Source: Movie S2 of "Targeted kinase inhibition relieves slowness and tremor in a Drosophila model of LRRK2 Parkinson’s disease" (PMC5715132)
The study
The authors express human LRRK2, normal or carrying Parkinson's disease-related mutations, in chosen neurons of adult Drosophila melanogaster. They test the proboscis extension response, a reflex in which sugar touching the legs can make the fly push out its proboscis.

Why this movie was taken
It is a sample recording of one fly with LRRK2-G2019S expressed in dopaminergic neurons (TH-GAL4, "TH>G2019S"); Movie S1 is the wild-type counterpart. The genotype is inferred from the order in which the text lists the movies, as the caption says only "Movie S2". In this assay, male flies are glued ventral side up to card, left 2–3 h, then offered a droplet of 100 mM sucrose at the legs. Single greyscale view through a stereomicroscope, with no fluorescent marker. Acquired at 200 frames/s (5 ms per frame if every frame was kept); playback rate, fly age and scale are not given. No labels or clock. The authors measured the distance between the eye and the proboscis tip in each frame.

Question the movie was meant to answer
How does the proboscis of this fly move over time, in speed, extent and smoothness?

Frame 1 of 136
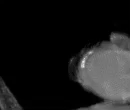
The reflex being filmed is a short sensorimotor loop. Sugar on the legs excites sweet-sensing gustatory neurons in the tarsal bristles. Their signal passes through the ventral nerve cord to the subesophageal zone in the brain, where motor neurons drive the muscles that swing out the rostrum, straighten the haustellum and open the labellum. In other work, dopamine adjusts the gain of this circuit, notably with hunger: the TH-positive neurons modulate the response but are not its motor neurons. LRRK2-G2019S, a mutation that raises kinase activity, is inferred to be expressed in those neurons here, so the movie probes whether altered dopaminergic cells change how the movement is executed. A single fly can show its trajectory but cannot assign the cause.

At this moment the fly appears to be at rest, with no proboscis projecting into the open space beyond the head. The large compound eye fills most of the head's side and gives a fixed reference for measuring the tip. A dim, rounded lobe at the head's margin may be antenna and face or the folded mouthparts; one frame cannot decide. Whether sugar has reached the tarsi is also not visible, so the fly may be unstimulated or within the reflex's latency.

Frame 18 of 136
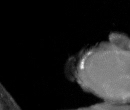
The fly is still not extending its proboscis, but the quiet head of the first frame has begun to move. The dim lobe at the head margin shifts outward by roughly 5% of the visible eye length. The antennal side and the rear margin of the head shift by about 2% in the same interval, so head motion explains up to about half of it. The lobe creeps out, holds from about frame 9 to 15, then advances again in the last three frames, about 15 ms if every frame was kept. Its bright spot becomes diffuse at the same time, suggesting that it tilts.

Neck muscles are therefore probably active, and the lobe adds a small movement of its own, whose source is unsettled. If the lobe is mouthparts, the rostrum could be starting to swing out; if it is an antenna, its basal muscles could be repositioning it independently of the feeding reflex. Sugar contact remains unseen, so neither latency nor any effect of LRRK2-G2019S can be judged. Continued outward travel and unfolding would favour proboscis extension.

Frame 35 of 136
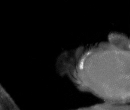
The fly now appears to be starting a proboscis extension: the rostrum swings out from the head. Before that, between about frames 18 and 28, the whole head rocks outward and away from the antennal side by roughly 4–5% of the visible eye length while the limb segment beyond it shifts too, so this was a general body movement. It carries the lobe with it; relative to the head the lobe eases back slightly and its bright spot returns, so the earlier advance was not the continuous onset. From about frame 29 the lobe accelerates outward, gaining roughly 15% of the eye length by frame 35, about 30 ms if every frame was kept, while the head settles back the other way.

The lobe's base draws out into folded tissue, and a small paddle emerges between lobe and eye. The paddle is probably a maxillary palp, which the rostrum carries, so mouthparts now fit much better than the antenna I considered; the oval structure farther along the head may be the antenna.

Rostrum protractor motor neurons have probably crossed the drive needed for a full swing. The weaker movement before it cannot be attributed to LRRK2-G2019S from one fly, and extension is still partial.

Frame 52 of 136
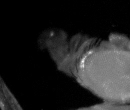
The fly carries its extension forward, with the rostrum swinging out and the haustellum starting to unfold from it. By frame 52 the tip has travelled about 35–40% of the visible eye length farther from the eye, in roughly 85 ms if every frame was kept. The paddle rides outward with the rostrum and the membrane behind it stretches into folds, which strengthens its reading as a maxillary palp.

The two segments now meet at a distinct corner, and late in the interval a cleft opens between the palp and the distal mouthparts. The rostrum protractors (muscle 9 in other work) therefore seem to lead, with the haustellum extensors (muscle 4) probably joining in later. The bend remains, and no labellar opening is clear.

The motion is uneven: rapid to about frame 41, slow until 46, then fast again, with tip and corner slowing together. Motor drive probably sagged and recovered, but a mechanical hand-over between segments could look similar, and one fly cannot link it to LRRK2-G2019S.

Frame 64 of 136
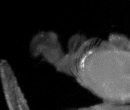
The fly now extends mainly at its second joint. The haustellum unfolds from a rostrum that has almost stopped advancing: the corner between them stays nearly fixed against the eye and the palp shifts only slightly, while the distal mouthparts rotate away and the cleft beside the palp widens. This supports the hand-over suggested earlier, with the rostrum protractors probably holding position while the haustellum extensors do most of the moving.

The tip gains roughly 15–20% of the visible eye length in about 60 ms if every frame was kept, slower on average than in the preceding interval, with small pauses. The labellum remains hooked over at the end and has not clearly opened, so its own muscles may not yet be fully recruited.

A bristly limb segment, probably a foreleg, also swings toward the mouthparts, fastest after frame 58, and its end, perhaps a joint, comes into view. Leg and proboscis motor circuits are therefore active together, but whether this is a response to sugar, struggling or a G2019S effect is unresolved.

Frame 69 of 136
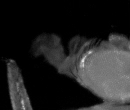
The fly's extension stalls short of full reach, and the proboscis jerks sideways and begins to ease back toward the head. Around frames 65–67, about 10 ms if every frame was kept, palp, rostrum–haustellum corner and labellum tilt together away from the antennal side by roughly 5–7% of the visible eye length, then partly swing back. The tip holds its reach until about frame 67, then slips back slightly, while the corner ends a few percent nearer the head and the cleft beside the palp narrows a little. The eye stays fixed, so this is proboscis motion, but it is small and could be a pause rather than committed retraction.

Because all parts tilt as a unit, the change is probably at the rostrum base: protractor drive has probably weakened, letting elastic tissue or retractor muscles pull it. The labellum still hooks over and shows no clear opening; its dimming may be tilt or loss of focus.

The leg swings steadily toward the mouthparts by roughly 15% of the eye length, without visible contact, so touch does not obviously explain the reversal. A faint continuation beyond its end supports a joint. The leg and rostrum now move differently, but this does not reveal a G2019S effect.

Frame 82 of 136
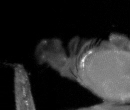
The proboscis is now withdrawing slowly and tilting away from the antenna as it does so. The tip comes nearer the eye by roughly 10% of the visible eye length in about 65 ms if every frame was kept, and the rostrum–haustellum corner moves by about 6%, much of it sideways toward the leg rather than straight inward. Most of this occurs between frames 71 and 78, followed by a slower creep, while the eye stays fixed and the palp hardly moves. The earlier reversal was therefore more than a brief pause, though retraction remains partial.

The corner stays bent and the cleft beside the palp remains open, so there is no wholesale refolding; since the tip moves farther than the corner, a small haustellum flexion may add to the rostrum's swing. Falling protractor drive, with elastic recoil, would fit this slow return; active retractor contraction is also possible. Fine spots sharpen on the labellum, probably as it tilts or enters focus, but its lobes do not clearly spread.

The leg keeps swinging inward, more slowly, and a thin continuation beyond its end strengthens the joint reading. The gap to the labellum stays open, so contact is not pushing the proboscis back. Repeated attempts in other flies would be needed to judge any G2019S effect.

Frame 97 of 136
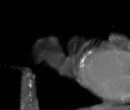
The fly's withdrawal stops and turns into a second, weak extension with a sideways wobble on it. The proboscis settles to its most retracted point of this interval near frame 85, then creeps outward from about frame 87. Over the next 50 ms, if every frame was kept, the tip gains roughly 5–7% of the visible eye length, much slower than the first swing, and the rostrum–haustellum corner about half as much. Meanwhile the labellum swings toward the antennal side by about 7–8% of that length up to frame 91 and swings back nearly as far by frame 96; the corner follows on a smaller scale and the eye stays fixed. The rostrum is therefore moving at its base, and the haustellum probably opens slightly or tilts.

A modest return of protractor motor drive would explain the outward part, since elastic recoil should only pull the proboscis in; a shifting balance between protractors and retractors could produce the wobble. The labellum stays hooked and unopened, so the fly hovers at partial extension rather than completing one cycle.

The leg advances fastest before frame 85, then slows, and the narrowed gap to the labellum stays open, so leg contact is not moving the mouthparts. Such wavering could reflect G2019S or ordinary variation; one fly cannot say.

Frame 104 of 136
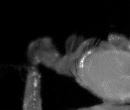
The fly strengthens its second extension. The tip gains roughly another 10% of the visible eye length in about 35 ms if every frame was kept, a clearly faster pace than the preceding creep. The rostrum–haustellum corner and palp move out with it throughout, at a bit less than half the tip's rate and only slightly faster in the last step; head drift of about 2% accounts for part of that. Rostrum protractors and haustellum extensors are therefore probably active together rather than in turn, since the angle between the segments also opens somewhat. This fits the earlier idea of motor drive rising and falling, here rising.

Fine bright spots appear on the inner edge of the labellum near the end, suggesting that it rotates or its folds shift, but it has not clearly spread.

The leg swings in mainly between frames 98 and 101, and its end now meets the labellum in projection, so contact is possible for the first time. It cannot be driving the extension mechanically, because the leg moves toward the head while the proboscis moves away. Touch or sugar carried on the leg could add sensory drive, but the outward movement began before the gap closed.

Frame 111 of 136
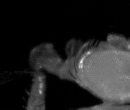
The fly's second extension gives way to a sideways swing and slight withdrawal. The proboscis first pivots away from the antenna and toward the leg with little change in reach, then between frames 107 and 109 its tip draws in by about 4% of the visible eye length. The swing totals roughly 12% of that length, mostly within about 25 ms if every frame was kept, and then nearly stops. Rostrum, palp and haustellum move together and the bend persists, while the head shifts by only about 2%, so the rotation is mainly at the rostrum base. Protractor drive has probably dipped again, with retractor tension or elastic recoil redirecting the rostrum, so the last burst was short-lived.

The leg end backs away in the same direction and stays beside the labellum. If they touch, the leg could be pulling the mouthparts or being pushed by them; separate, concurrent motor commands would look similar. The labellum remains unopened, and the wavering still cannot be assigned to G2019S.

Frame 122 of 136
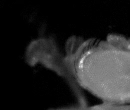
The fly draws its proboscis in a little further, holds it, then drives it out a third time while the leg folds and sweeps across the mouthparts. The tip retreats by roughly 7–8% of the visible eye length up to about frame 115 and holds until 118. It then gains roughly 15% by frame 122, about 20 ms if every frame was kept. The palp swings toward the antennal side by about 6% over the same frames, starting with the tip, so the rostrum is moving from the outset, with haustellum extension or tilt probably adding the rest. The labellum still does not clearly spread.

The leg's joint travels along the head toward its base, opening a gap to the mouthparts, so pulling by the leg cannot explain the hold. The segment beyond the joint comes into view, narrow at the joint and broader farther out, which suggests a tibia and makes the joint probably femur–tibia. The femur folds back toward the head, and the tibia then swings quickly across the proboscis. The outward stroke starts by about frame 119, before this crossing, which favours fresh motor drive, though a push may add to it by 122. The sweep could be grooming or struggling; a G2019S effect remains untestable here.

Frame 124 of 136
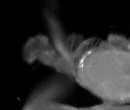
The fly continues its third outward stroke while the foreleg drives up across the base of the proboscis. The tip gains another 5% or so of the visible eye length in about 10 ms if every frame was kept, spread over both frames. The rostrum–haustellum corner and palp shift toward the antennal side at least as far as the tip moves out, so the rostrum's share of the movement has grown since the stroke began, probably under renewed protractor drive. The haustellum stays bent and the labellum hooked and unspread.

The leg moves much faster. The femur, which had folded toward the head, now opens again from its base: its joint with the tibia rises beside the head in frame 123 and is lost near the rostrum base by 124, leaving the tibia lying across the rostrum beside the palp and the femur sweeping up behind it. Because the proboscis tilts the same way as the leg, a mechanical push could now explain part of the motion. Grooming and struggling remain possible, and tip speed here is a poor readout of motor drive alone, or of any G2019S effect.

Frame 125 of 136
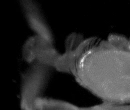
The fly's third proboscis stroke pauses while its foreleg sweeps outward along the mouthparts. The tip and labellum hardly shift, and the rostrum–haustellum corner moves by only a percent or two of the visible eye length. The tibia, by contrast, travels about a third of that length from the rostrum base to the labellum, in about 5 ms if every frame was kept. The femur swings with it, pivoting by roughly 25° in the same sense as in the preceding step, so this is one continuous opening of the leg at its base, which first lifted the joint past the head and now carries it outward. A fast extensor burst at the base of the femur would explain it.

The proboscis is neither dragged nor bent by this sweep. The leg therefore probably passes in a different plane or brushes it only lightly, which weakens my suggestion that a push produced the preceding tilt. Protractor and extensor drive may be briefly holding the mouthparts, though one frame step cannot separate a hold from a turning point. The blurred limb now veils the haustellum and part of the labellum, so labellar opening cannot be judged. A stroke along the proboscis resembles grooming, but struggling still fits.

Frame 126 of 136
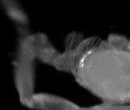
The fly keeps opening its foreleg past the mouthparts while the rostrum stays out. The base segment at the rear of the head, now in view, shifts only slightly, but the femur pivots outward from leaning toward the proboscis to standing across the labellum. Its far end travels roughly half the visible eye length in about 5 ms if every frame was kept. The base segment meets the narrow end of the femur and is therefore probably the coxa, so the joint opening here is probably coxa–trochanter, under extensor drive. Less blur on the femur suggests that its proximal part is slowing. A narrowing beyond the labellum is the femur–tibia joint seen earlier, with the tibia continuing past it and the angle between them widening.

The palp and rostrum–haustellum corner barely move, so a second step without rostrum motion favours a brief hold, probably maintained by protractor drive. The femur now masks the labellum and probably passes in front of it, so light contact remains possible. Tip position and labellar opening cannot be read here, and an eye-to-tip measurement could mistake leg for proboscis. Grooming and struggling both still fit.

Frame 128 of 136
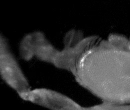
The fly keeps opening its foreleg at the base, carrying it off the mouthparts, while the proboscis resumes a slight outward advance. The femur pivots about 10–15° in each frame step, slower than the preceding flick, probably under waning extensor drive at the coxa–trochanter joint or momentum. The coxa also lifts slightly toward the proboscis, so the whole limb contributes. A small bright piece between coxa and femur is probably the trochanter, which supports this naming.

The exposed labellum is still hooked back toward the leg side, with a notch separating it from the haustellum and no clear spreading of its lobes. Palp, rostrum–haustellum corner and labellum all shift together by about 4–6% of the visible eye length, outward and toward the antennal side, mostly in the last step, when a gap separates leg and labellum. The leg is therefore not pushing then. Protractor drive probably rises again, though release from light leg contact could add to it. The hold thus lasted only a few frames. The tip can be measured again, but neither the wavering nor the leg movement can be assigned to G2019S.

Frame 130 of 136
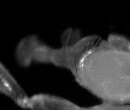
The fly pushes its proboscis out further, and its haustellum unfolds at the second joint again. The first frame step changes little. In the next, about 5 ms if every frame was kept, the tip moves outward and the labellum swings toward the leg side by roughly 8–10% of the visible eye length. The palp meanwhile shifts about half as far, outward and toward the antennal side. Since base and end move in opposite lateral directions while the haustellum comes more into line with the rostrum, this is joint opening rather than a swing of the whole proboscis. Haustellum extensor drive has probably risen on top of modest protractor drive.

The foreleg withdraws: the femur stops pivoting after the first step, and the coxa, which had been lifting, drops away from the head. The gap to the labellum stays open, so the leg neither pushes nor pulls this unfolding. The labellum remains hooked, and its blur, from speed or depth, prevents judging lobe opening.

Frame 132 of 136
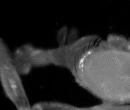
The fly brings its haustellum almost into line with the rostrum, the straightest posture so far. The labellum swings another 12–15% of the visible eye length toward the leg side, while the palps ride outward by roughly 10%; the tip itself gains little reach. This continues the joint opening of the last step, probably with haustellum extensors and rostrum protractors active together. Most of the movement falls in the first frame step, then slows, as the joint nears its limit or drive wanes.

The palp followed until now is clearly a pair: two paddles part as the mouthparts move. The labellum sharpens and its two ends stand out beside the haustellum, but it is no wider, so spreading is still not shown.

The foreleg reverses: its coxa drops while the femur folds back toward the mouthparts, overlapping the labellum's edge by frame 132. Leg and labellum approach each other, so the leg did not push this opening, but contact could now brake it. A G2019S effect remains undecidable.

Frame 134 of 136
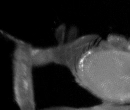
The fly keeps its haustellum nearly straight and lets the rostrum edge out a little more, so the extension is reaching a plateau. The palps ride outward by roughly 3–4% of the visible eye length over two steps, while the haustellum's bright patch barely moves. Protractors and extensors are probably holding the posture against recoil, with only slight further protractor drive.

The foreleg continues its return: the coxa drops further from the head and the femur pivots about 20° inward, at a similar pace in both steps. It covers the labellum's edge, then all of it, by frame 134. The labellum held position in frame 133 while partly covered, and the proboscis does not bend or retreat. The leg therefore probably passes in front or touches lightly, which weakens my suggestion of braking.

A thin bright line angled away from the head at the femur's end resembles the one seen during its first approach and is probably the lit edge of the tibia. Tip reach and labellar opening are now hidden, and neither movement can be tied to G2019S.

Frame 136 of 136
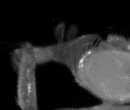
The fly ends the recording with its proboscis still extended and nearly still. In the first step the rostrum and haustellum almost hold while the femur slides about 8% of the visible eye length toward the head, uncovering the labellum's outer edge. In the last step, about 5 ms if every frame was kept, the femur slows. The palps and haustellum then shift about 2% toward the antennal side, and the labellar edge advances by 1% or less. A slight rise in protractor drive, light leg contact or small head movement could each produce so small a shift. The line marking the tibia fades to a faint haze, probably turning out of focus.

More labellum is visible, but the femur still crosses it, so lobe spreading remains unshown.

Over roughly 0.7 s, this fly made an uneven extension with stalls, partial withdrawals and renewed strokes, and never fully retracted after extending. That could reflect unstable motor drive or leg interference; attributing it to G2019S needs the wild-type movie and many flies.

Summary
Sugar on the legs excites sweet-sensing neurons. Their signal reaches proboscis motor neurons in the subesophageal zone, which drive the rostrum protractors and haustellum extensors. In other work, dopamine tunes this loop. Times assume 5 ms per frame.

The fly starts with its mouthparts folded. Small movements near 0.08–0.14 s are partly a rocking of the whole head. From about 0.14 s the rostrum swings out, slows at 0.20–0.225 s, then resumes. The haustellum takes over by about 0.3 s. The proboscis stalls at about 0.33 s, tilts sideways, and withdraws partly until 0.42 s. It wobbles and creeps out again, faster by 0.515 s, then pivots sideways and draws in until 0.57 s. A third stroke begins near 0.585 s and, after a brief hold, nearly straightens the haustellum by 0.655 s. The proboscis is still extended when the movie ends at 0.675 s. A foreleg approaches, folds, flicks across the mouthparts and returns. Fluctuating protractor and extensor drive probably explains most of the unevenness, though leg contact may contribute.

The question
The movie answers this partly. The extension is broken rather than smooth. The tip ends roughly one visible eye length beyond its start (frames 1 and 136), having covered about three-quarters of that by the first stall (frames 64–69). The first swing gains about 15% of eye length in 30 ms (29–35), the later creep only 5–7% in 50 ms (87–97), and the third stroke 15% in 20 ms (118–122). Partial withdrawals occupy frames 67–85 and 107–115. The labellum also swings from side to side by 5–13% of eye length, away from the antenna at 65–67, 71–82, 91–96 and 105–109 and back at 85–91. In Movie S1, the presumed wild-type counterpart, the proboscis makes most of its extension in about ten frames (19–28), and no clear withdrawal follows, although a leg overlies it.

The leg hides the tip around 125–126 and 134–136, and full retraction is not recorded. Sugar contact is unseen, so latency is unknown. One fly per genotype, with genotypes inferred, cannot show that G2019S causes the unevenness.

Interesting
1. The two joints share the work differently in different strokes. The haustellum moves on a nearly fixed rostrum in frames 52–64, whereas in 97–104 and 118–122 the rostrum moves out along with the tip. In other work, separate motor neurons drive each joint and haustellum extension can be evoked alone [PMC7316511], so the recruitment may vary from stroke to stroke. I am moderately sure, as tilt could mimic unfolding. Tracking both joint angles from two views, then silencing each motor pool, would test it.

2. The foreleg moves during extension and sweeps across the mouthparts (frames 121–127). It could be grooming, struggling or feeding-related reaching. The movement is certain, its meaning is not. The first side-to-side swings come before leg and labellum meet, so the leg cannot explain all the wavering. Comparing sugar with water, and flies with forelegs restrained, in both genotypes would show whether the leg is sugar-driven and how much it adds.

3. The labellum never clearly spreads, even when the haustellum is almost straight (frame 132), whereas in Movie S1 it appears to flare into pointed lobes from about frame 26. Labellar extension and opening have their own muscles [PMC7316511] and may need stronger drive or sugar on the labellum itself. I have low confidence, because the leg and blur hide it late. Frontal filming while sugar is applied to legs or labellum, with labellar motor neuron imaging, would test this.

